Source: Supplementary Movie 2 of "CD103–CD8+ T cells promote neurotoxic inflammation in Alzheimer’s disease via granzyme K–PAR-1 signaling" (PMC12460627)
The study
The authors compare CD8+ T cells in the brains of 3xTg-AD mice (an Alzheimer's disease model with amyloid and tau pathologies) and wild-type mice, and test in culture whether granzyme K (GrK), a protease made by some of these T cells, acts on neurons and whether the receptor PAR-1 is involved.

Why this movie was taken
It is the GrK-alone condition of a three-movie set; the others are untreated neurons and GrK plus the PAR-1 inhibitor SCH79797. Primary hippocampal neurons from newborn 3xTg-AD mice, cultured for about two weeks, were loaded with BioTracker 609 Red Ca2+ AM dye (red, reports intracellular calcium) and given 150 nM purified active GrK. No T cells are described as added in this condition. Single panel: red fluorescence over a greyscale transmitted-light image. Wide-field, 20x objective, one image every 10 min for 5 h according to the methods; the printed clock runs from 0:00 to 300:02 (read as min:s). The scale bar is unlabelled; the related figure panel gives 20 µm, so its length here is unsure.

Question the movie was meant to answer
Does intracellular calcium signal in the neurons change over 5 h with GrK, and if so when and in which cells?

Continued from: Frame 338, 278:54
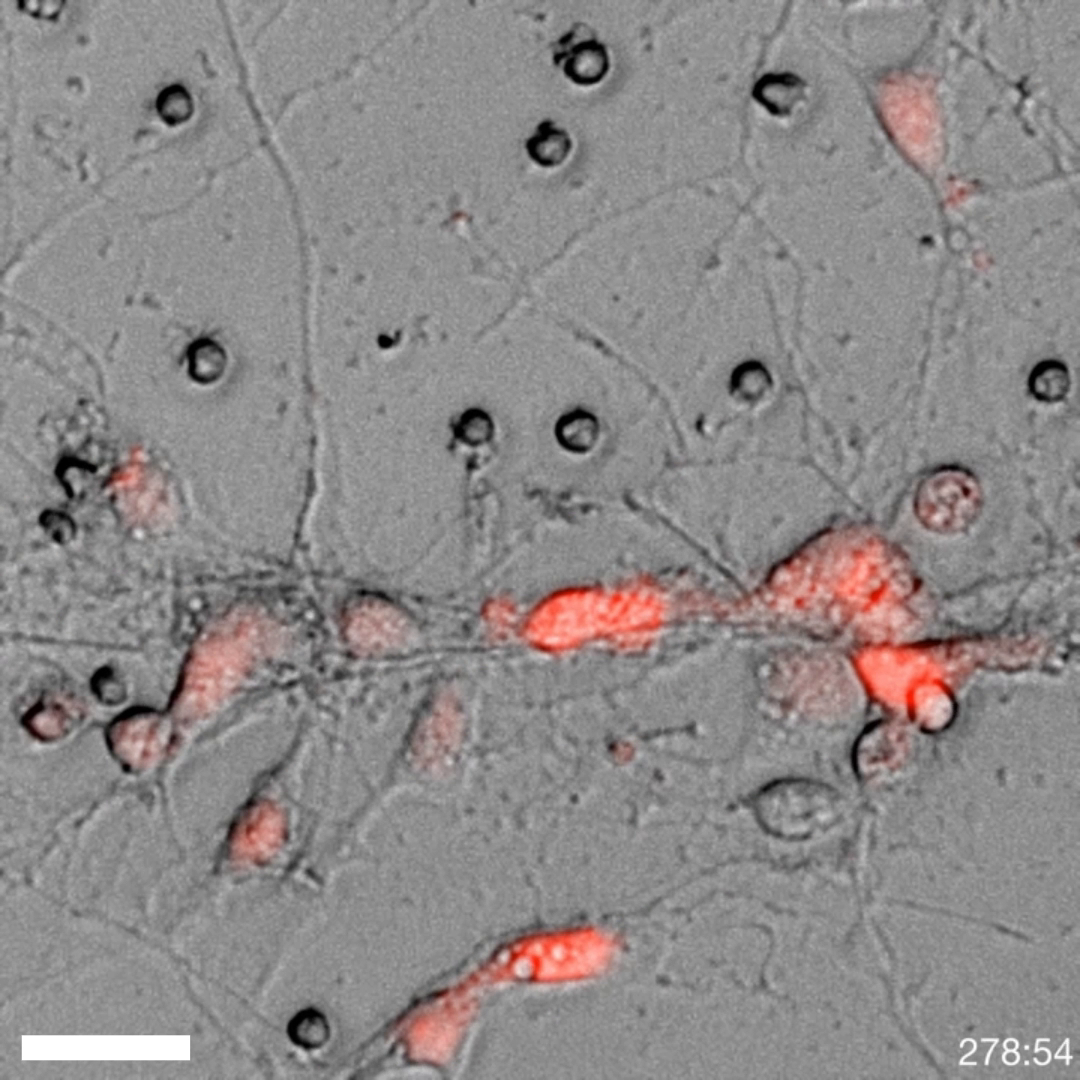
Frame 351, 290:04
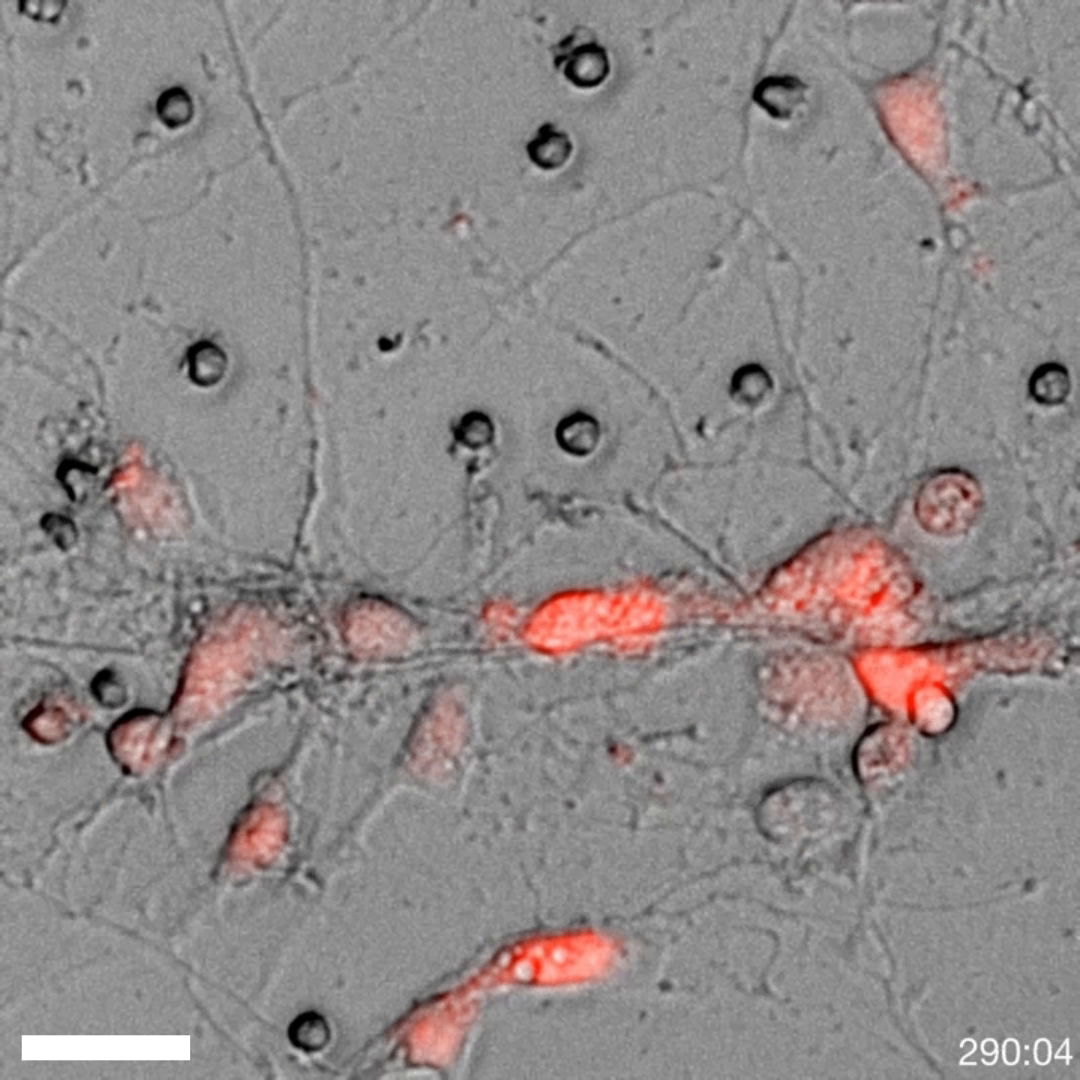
The last intact soma that had stayed dark, the spindle-shaped cell below the bundle, is now changing shape and beginning to show calcium-dye signal. Its rim pales by 280:08; by 290:04 it loses its pointed end, its outline is rounder, and a bare, speckled trace appears inside. Swelling or loss of attachment as ion and water control fails could explain this, with calcium rising alongside, but cytoskeletal retraction or local refocusing is also possible, and the trace is too weak to establish a calcium rise.

The large granular cell just below the bundle strengthens further, while the brightest cells change little, through a new balance or display saturation. The teardrop-shaped neuron stays loaded without another drop, and the rounded swelling at its neck grows and takes on weak signal, as a bleb continuous with the loaded cytosol would. A weak spot persists at the neurite end above the bundle.

The fine process that had been growing beyond the spindle-shaped cell stalls by 280:08: its shaft bends and its tip condenses into a small dark bulb, probably a collapsed growth cone. Main neurites remain continuous after 290 min of granzyme K.

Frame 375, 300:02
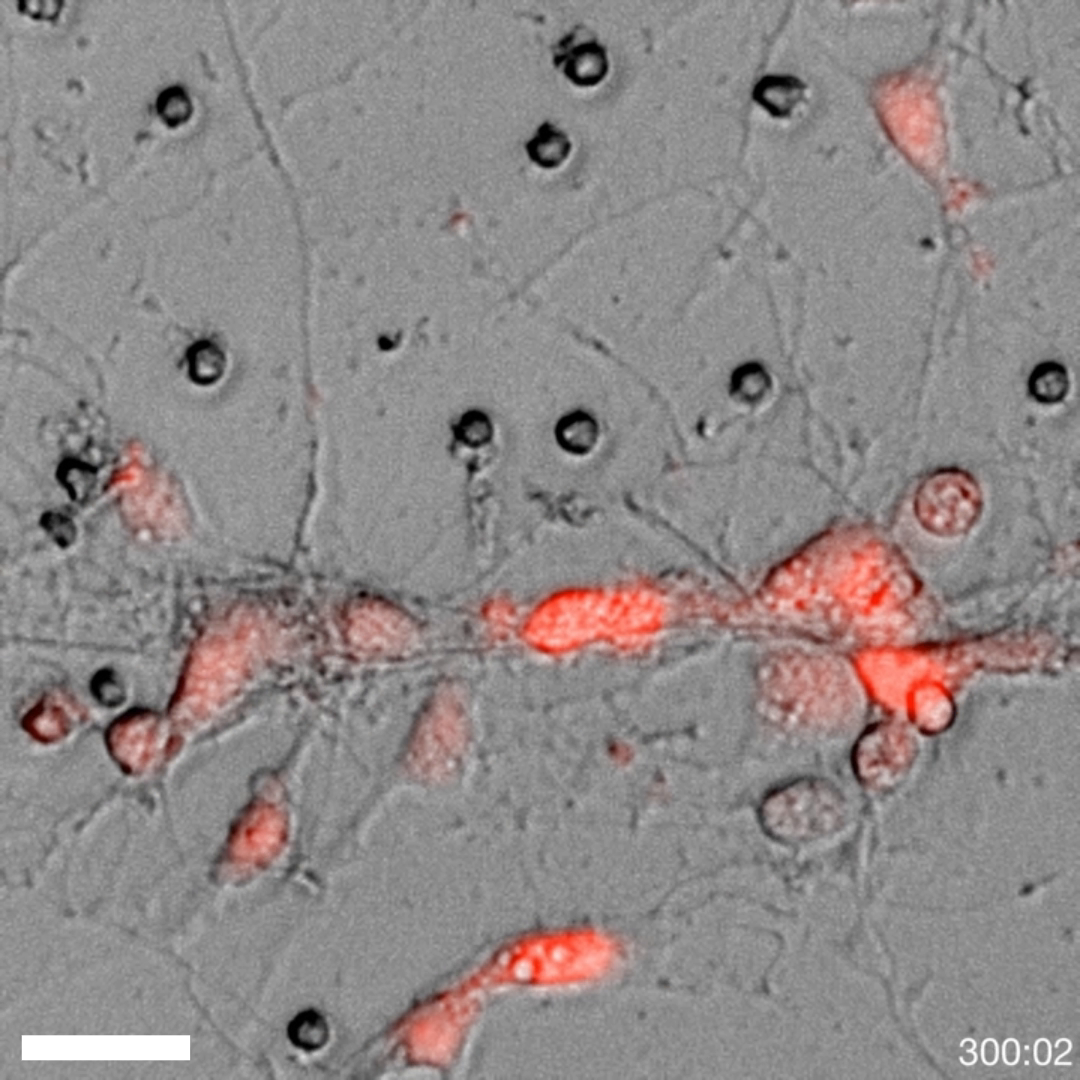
The spindle-shaped cell has rounded into a compact oval with a sharp rim, and a weak, speckled calcium-dye signal now spreads across its soma. It holds its earlier form almost to the end, then changes at the last sampling step, so last interval's trace was not just a focus flicker. Retraction and partial detachment as calcium balance fails seem more likely than simple swelling, although this could also be a dying cell gathering dye.

The fine process beyond it has a fainter shaft, with the dark bulb still at its tip, and some fine neurites above the bundle look interrupted. This is the end of a slow fade over more than an hour, while the round bodies stay equally sharp, so early thinning or retraction is more likely than a late loss of focus. Thicker processes remain continuous, though one long process joining the bundle has also lost contrast. Other cells keep or slightly strengthen their signal.

Over 5 h with granzyme K, signal thus passed from one transient to sustained, staggered elevation in nearly all somata, mostly after about 140 min. This culture alone cannot separate PAR-1 signalling from dye accumulation or light stress.

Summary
Neurons keep cytosolic calcium low by pumping it out and storing it in the ER and mitochondria; the dye reports when that balance shifts, or when dye itself accumulates. For about 140 min with granzyme K, most cells stayed below threshold. The wedge-shaped cell had a fluctuating local signal, and an oval soma on the bundle had one cell-wide rise, seen by 51 min and nearly gone by 81 min.

From about 140 min, signal spread through the granular cell on the bundle and back into the adjoining oval soma, which this time did not clear. Others followed one by one, reaching the distant angular cell by about 190 min. The teardrop-shaped neuron and the vacuole-filled cell swung up and down. After about 260 min most weaker cells rose together, and by 300 min nearly all somata and some processes carried signal. A flat cell and the spindle-shaped cell rounded up, and the teardrop-shaped neuron formed a swelling at its neck. Thick processes stayed continuous; some fine neurites faded gradually over the last hour or more.

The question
Yes, the dye signal changes: it rises late, cell by cell, in nearly all somata. At 0:00 and 80:56 only faint local signal is present; at 150:40 the granular cell leads several neighbours; at 229:06 more cells respond; at 300:02 almost all do, while isolated dark round bodies stay unlabelled.

The companion movies help but do not settle the cause. Untreated neurons also load late, from about 170 min, in about four cells; with SCH79797 the first cell lights near 70 min and about six carry signal at the end. Displayed signal finally covers about 10% of the field with granzyme K, 1% untreated and 2% with the inhibitor. The response is therefore broader with granzyme K, and the difference is compatible with PAR-1 involvement, but some late rise occurs without the protease. This is one field each, with different cells and possibly different display thresholds. A single-wavelength dye cannot separate calcium from dye accumulation, cell identity is unmarked, and brief spikes are missed. The two-hour delay is also long for direct receptor-driven release; in dentate neurons PAR-1 does couple to calcium release and stronger NMDA responses (PMC3170262), so a slower, excitability-driven route is possible.

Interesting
First, the broad, flat cell above the wedge-shaped cell became a compact, vesicle-filled sphere between about 150 and 200 min, some 50 min before showing clear signal. The rounding is certain; its cause is not. PAR-1 can couple to G12/13 (PMC3170262), which drives RhoA contraction in other cells, but early death fits too. A viability dye and ROCK inhibition would test this.

Second, the teardrop-shaped neuron contracted within the first 70 min, then lost and regained signal while others stayed bright. Cells may differ in calcium clearance, receptor levels or activity. The swings are clear, their cause is not. A ratiometric or genetically encoded sensor, faster imaging, tetrodotoxin and later neuron/glia staining could separate these.

Third, a fine process beyond the spindle-shaped cell lengthened by about half between 250 and 270 min, then stalled and formed a bulb at its tip as that cell rounded. Growth-cone collapse from local calcium loading is possible, but the process carries no detectable signal, so confidence is low. A neurite marker with a sensor in the growth cone, followed beyond 5 h, would distinguish this from ordinary pausing.

